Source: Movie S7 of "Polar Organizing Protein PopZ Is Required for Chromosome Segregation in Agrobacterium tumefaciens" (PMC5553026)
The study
The authors delete popZ, the gene for a polar organizing protein, in the rod-shaped bacterium Agrobacterium tumefaciens, which grows from one pole. They film living cells to examine what PopZ does in cell organization and the cell cycle.

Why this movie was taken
To follow the centromere of chromosome I in ΔpopZ cells. Cells lie on an agarose pad at room temperature. YFP-ParBI (yellow), made from an inducible plasmid, binds and marks the chromosome I centromere; phase contrast is gray. The two panels appear to be separate fields: left, YFP-ParBI on phase contrast; right, the same plus DAPI (blue), which stains total DNA. The right panel is black in the last frame, probably because that series is shorter. There are 18 frames; no clock or scale bar is visible in the frames supplied, and the frame interval is not stated.

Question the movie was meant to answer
In cells without PopZ, where are the chromosome I centromeres and the total DNA as cells grow and divide, and how are they distributed between daughter cells?

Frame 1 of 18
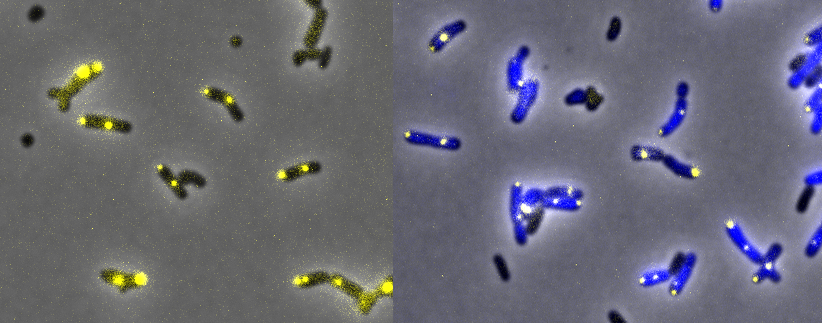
Agrobacterium tumefaciens grows by adding wall at one end, the new pole, while the opposite old pole stays largely inert. Before each division it must copy chromosome I and move one copy's centromere to the new pole. ParBI binds the centromere, so each YFP-ParBI focus reports one centromere or several clustered together, and a ParA-type ATPase normally drives their separation. In wild-type cells, other work places one centromere at the old pole and its sister at the growing pole, where PopZ is concentrated. Deleting popZ tests whether the sister can still reach and stay at that pole, and whether each daughter inherits DNA.

Segregation already looks disturbed. Many rods hold one focus at a pole and another near mid-cell, leaving the opposite end without one. The polar focus is probably at the old pole, but a single frame cannot identify pole age, and some second centromeres may simply be in transit. Several cells branch or form Y shapes, which suggests misplaced growth or division. Dark rods without DAPI signal lie among stained cells and are probably anucleate, though poor staining is possible. One such compartment, touching a DAPI-positive cell, has diffuse YFP-ParBI and no focus, as expected if the protein has no centromere to bind.

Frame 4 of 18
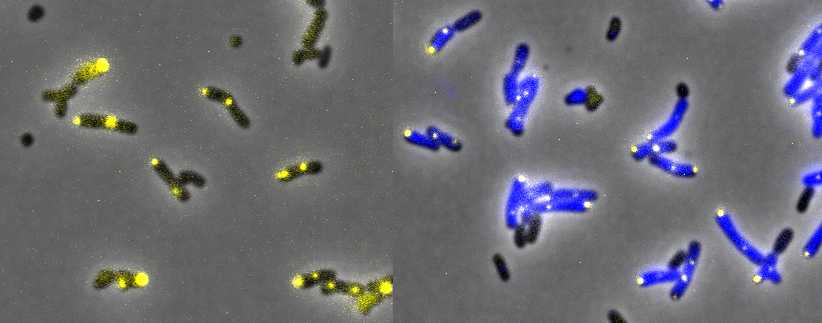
Divisions in these ΔpopZ cells are now producing daughters that appear to lack DNA, which strengthens the earlier reading of dark rods as anucleate. In the clustered cells, the end of one rod loses its DAPI signal and becomes a separate dark compartment. Another rod constricts with its far half dark and both ParBI foci in the DNA-containing half. Because DAPI brightens in neighbouring cells, dye fading is an unlikely cause. The second centromere probably stopped short of the division plane, and its chromosome stayed with it.

Centromere separation itself still works. In one of two recently divided cells, a subpolar focus splits in two; one copy reaches the outer pole while the other stops well inside the cell. ParA probably still moves centromeres, while PopZ would normally help bring or hold one at the new pole. Segregation does not always fail: another rod divides into two DAPI-positive daughters, each with a centromere focus.

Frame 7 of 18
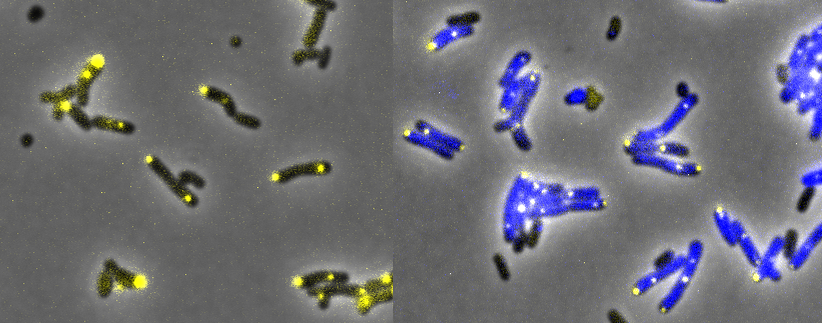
Centromere segregation without PopZ proves variable rather than blocked. In two rods of the left field, the second ParBI focus moves from about 60% to about 80% of the cell length while the cell grows, so the earlier arrangement was transit, not arrest. It still halts short of the tip, whereas both wild-type centromeres sit at the pole tips (PMC9239152). ParA could drive the movement, with polar capture missing.

Three other cells in that field divide or start to, with different results. A rod in the left cluster splits between its two foci, giving each daughter a centromere. The Y-shaped cell beside it separates so that one unbranched daughter keeps both bright foci, while the branched daughter has only diffuse ParBI and is probably anucleate. A third rod constricts beyond its inner focus, leaving one half without a focus.

The same two outcomes appear with DNA stained. A long rod divides into two DAPI-positive daughters, each with a focus. The half-dark rod noted earlier completes division, its dark daughter swinging alongside the sibling that keeps both foci, and another dark compartment breaks free. Isolated dark rods do not elongate measurably, as expected if they lack the genome needed for growth.

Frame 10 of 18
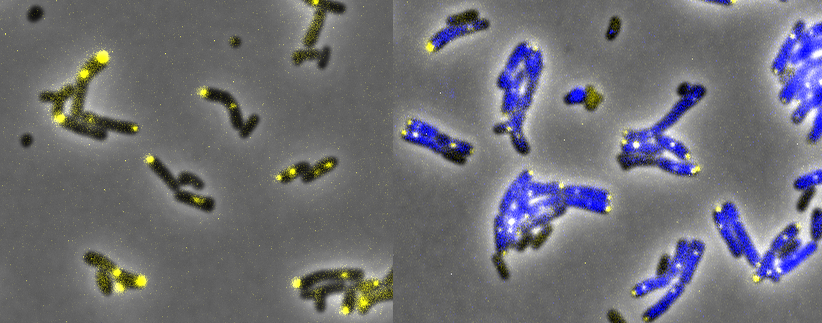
Centromere position at the time of division is now deciding what each daughter inherits. In the left field, two rods that had carried a centromere at one pole and another near the opposite pole divide near the middle, and both daughters of each keep ParBI foci. In one pair each daughter soon shows two foci, so a new round of centromere separation has probably begun. The rod that constricted beyond its inner focus instead bends sharply at the division site: both visible centromeres stay on one side, and its focus-free half is probably anucleate.

The DAPI field shows that a dark end can still be rescued. In one short cell in a cluster, a single focus gives way to one inside and one at the outer pole, and DAPI now fills that formerly dark end. ParA probably pulls the centromere there, and the chromosome follows. Dark ends therefore predict DNA loss only if division comes before the centromere crosses, whereas separated dark compartments remain dark.

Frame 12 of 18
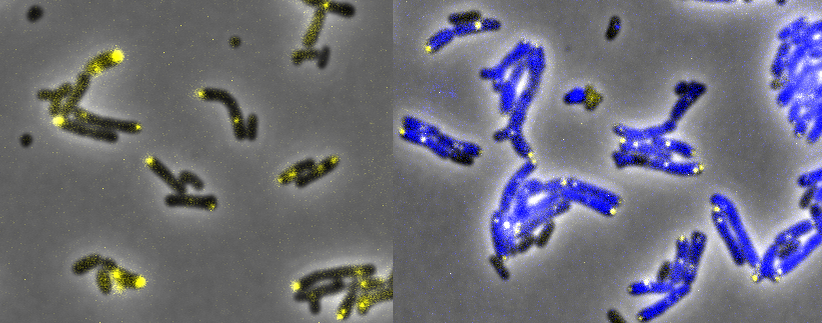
A daughter that inherited both centromeres can now set up a proper second division. With DNA stained, the sibling of a shed dark compartment has kept its polar focus, and its other focus has advanced as the cell lengthened from the division end. The two foci now lie about twice as far apart as just after that division; DAPI has spread into the new half, and a waist forms between them. Growth and ParA-type movement probably both contribute.

The bent cell in the left field repeats this: its focus-free daughter appears to separate and swings alongside, while the retained inner centromere moves on toward the new pole. In the T-shaped pair, the mid-cell focus of one daughter splits; one copy reaches the outer pole and a fainter one stays near mid-cell. That outer pole has probably become an old pole, where centromeres can still be held without PopZ (PMC9239152).

Other divisions remain uneven. The unbranched daughter of the Y-shaped cell separates just beyond its inner focus, leaving a second focus-free half. In the clustered cells, a long rod kinks at a division site. Its outer half is dimmer in DAPI but brighter than the adjoining dark compartment, and keeps a weak focus, so it probably retains DNA.

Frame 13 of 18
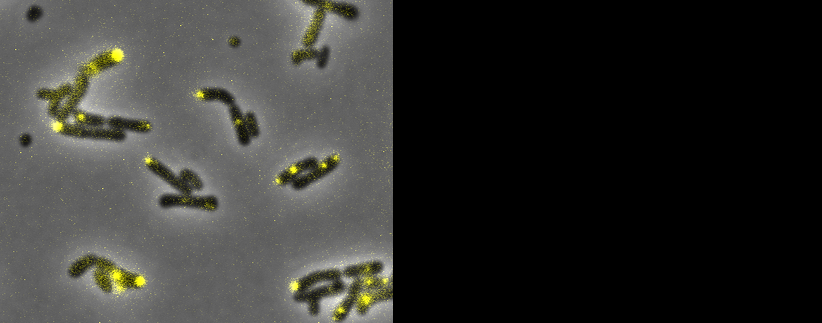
Cells that inherited a centromere carry on with growth, segregation and division, while a focus-free daughter stays small. In the left cluster, the daughter with a ParBI focus near each end now divides midway between them, and each product keeps a focus. Its sibling still carries a single bright polar focus, so siblings differ in how far segregation has progressed. The two side-by-side daughters of the earlier symmetric division each keep two resolved foci, so their re-separation has lasted.

The bent cell thins between its two centromeres, as if it too is about to divide, this time with one on each side. Its focus-free sister lies alongside with little growth, probably because it lacks chromosome I. In the T-shaped pair, the polar focus of one daughter broadens while the faint focus near mid-cell persists and brightens slightly. It is probably a sister centromere in transit.

The DAPI series has ended, so DNA content can now only be inferred from ParBI.

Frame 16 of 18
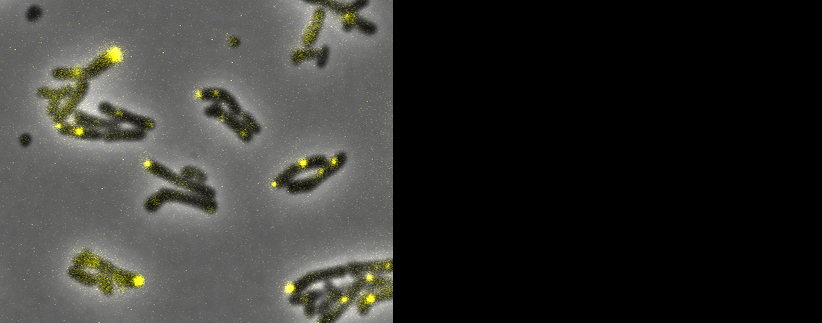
ParA-type segregation probably still carries sister centromeres away from the pole, but without PopZ the distance travelled varies. In the T-shaped pair, the weak mid-cell signal was indeed a departing sister: ParBI marks one end and a site close to the other, but the moving focus stops short of the tip. The rod then bends near that focus, and both foci dim. Its sibling lengthens at the end opposite its polar focus, as expected if that centromere stays at the old pole while wall is added at the new one.

The daughter of the Y-shaped cell that kept both centromeres behaves the same way. It grows a narrow arm from its recent division end, off its old axis, and the second focus moves into the base of that arm while the bright focus stays at the far pole. Its focus-free sister lies beside it without growing visibly.

In the left cluster, a long rod splits its polar focus, yet the second copy moves only a short way and the cell constricts beyond it. The bent cell does better: it divides between its two centromeres, and one daughter soon shows two foci. The other daughter's division end widens into a blunt, two-lobed tip, probably a growing pole starting to split.

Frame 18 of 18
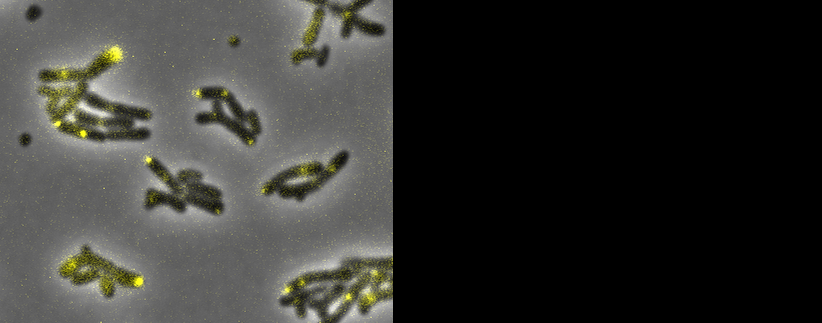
Growing poles now lose their shape while division again outruns segregation. One daughter of the bent cell has split the pole formed at its last division into two arms, making a Y, with a weak ParBI focus in only one. In the side-by-side pair, a daughter swells near its division end and puts out a small side bud. In the T-shaped pair, one end becomes blunt and forked-looking. Growth-pole splitting is known in ΔpopZ cells (PMC5686542), and here it probably builds the branches directly.

The T-shaped pair also shows both inheritance outcomes. The rod with the bright polar focus divides near its middle while that focus has only just split; both centromeres stay in one daughter, and the other, with no visible focus, is probably anucleate. Its sibling divides too, but there the sister centromere had already crossed, and each half keeps weak ParBI signal.

In the left cluster, the cleft beyond the two foci persists, supporting a lopsided partition. In the bent cell's other daughter, the second focus moves farther from its pole, so ParA-type transport probably still works. What seems unreliable is its coordination with division. Several foci dim together at the end, so that alone does not show centromere loss.

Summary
*A. tumefaciens* normally moves one copy of its chromosome I centromere to the growing pole before dividing. In these ΔpopZ cells movement continues, but arrival is unreliable. At frame 1, many rods hold one ParBI focus at a pole and another near mid-cell; some cells branch, and some rods lack DAPI signal. By frame 4, divisions release DAPI-dark compartments from DNA-containing siblings. By frame 7, the second centromere of two rods has reached about 80% of the cell length, while a Y-shaped cell sheds a focus-free branched daughter and another rod constricts beyond its inner focus. By frame 10, the two rods have divided into focus-bearing daughters, and DAPI fills one formerly dark end once a centromere reaches it. By frame 12, a daughter that kept both centromeres has spread them apart and is constricting between them. In frames 13–18, centromere-bearing cells grow, re-separate their foci and divide, some equally and some lopsidedly, and growing poles widen, split or bud. ParA probably drives the movement; PopZ probably makes its destination, and its coordination with division, dependable.

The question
Without PopZ, one centromere usually lies at or near a pole, while its sister stops at variable distances, often short of the opposite tip. Fixed positions in other work agree: the old-pole copy stays, the second lies away from the pole (PMC9239152). DNA generally lies where centromeres are, leaving some cell ends dark. Division then gives either two centromere-bearing daughters or one daughter with both visible centromeres and another with none, which probably lacks DNA. A daughter with both can divide productively later. The movie answers partly. Frames 1, 4, 7, 10 and 12 show DNA with ParBI, and frames 13–18 extend the centromere result only. There is no wild-type comparison, no count of cells and no stated interval, and weak foci may be missed. ParBI reports only chromosome I.

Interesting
First, DNA seems to follow the centromere: a dark end fills with DAPI as a focus reaches it (frame 9), and in a second cell DAPI spreads into the growing half as the focus advances (frames 7–12). The centromere may lead bulk chromosome movement. Confidence is moderate, from two cells. Image ParBI with a labelled nucleoid protein at short intervals, with and without ParA depletion.

Second, DAPI-dark compartments persist for many frames without measurable elongation, and one holds diffuse ParBI. Inherited proteins may maintain the cell body without supporting growth. Confidence is high for the lack of growth, lower for the cause. Track membrane potential and new wall synthesis, with a label for chromosome II and the plasmids.

Third, branches form during the movie: one pole splits into two arms, another cell buds and a third end looks forked (frames 16–18). Growth-pole splitting is already known in ΔpopZ cells (PMC5686542); new here is that a weak focus lies in only one arm. A split pole may offer the centromere two destinations but receive it in one. Confidence is low, from one cell. Follow ParBI in many splitting poles with pulse-labelled new wall and FtsZ, against a complemented strain.

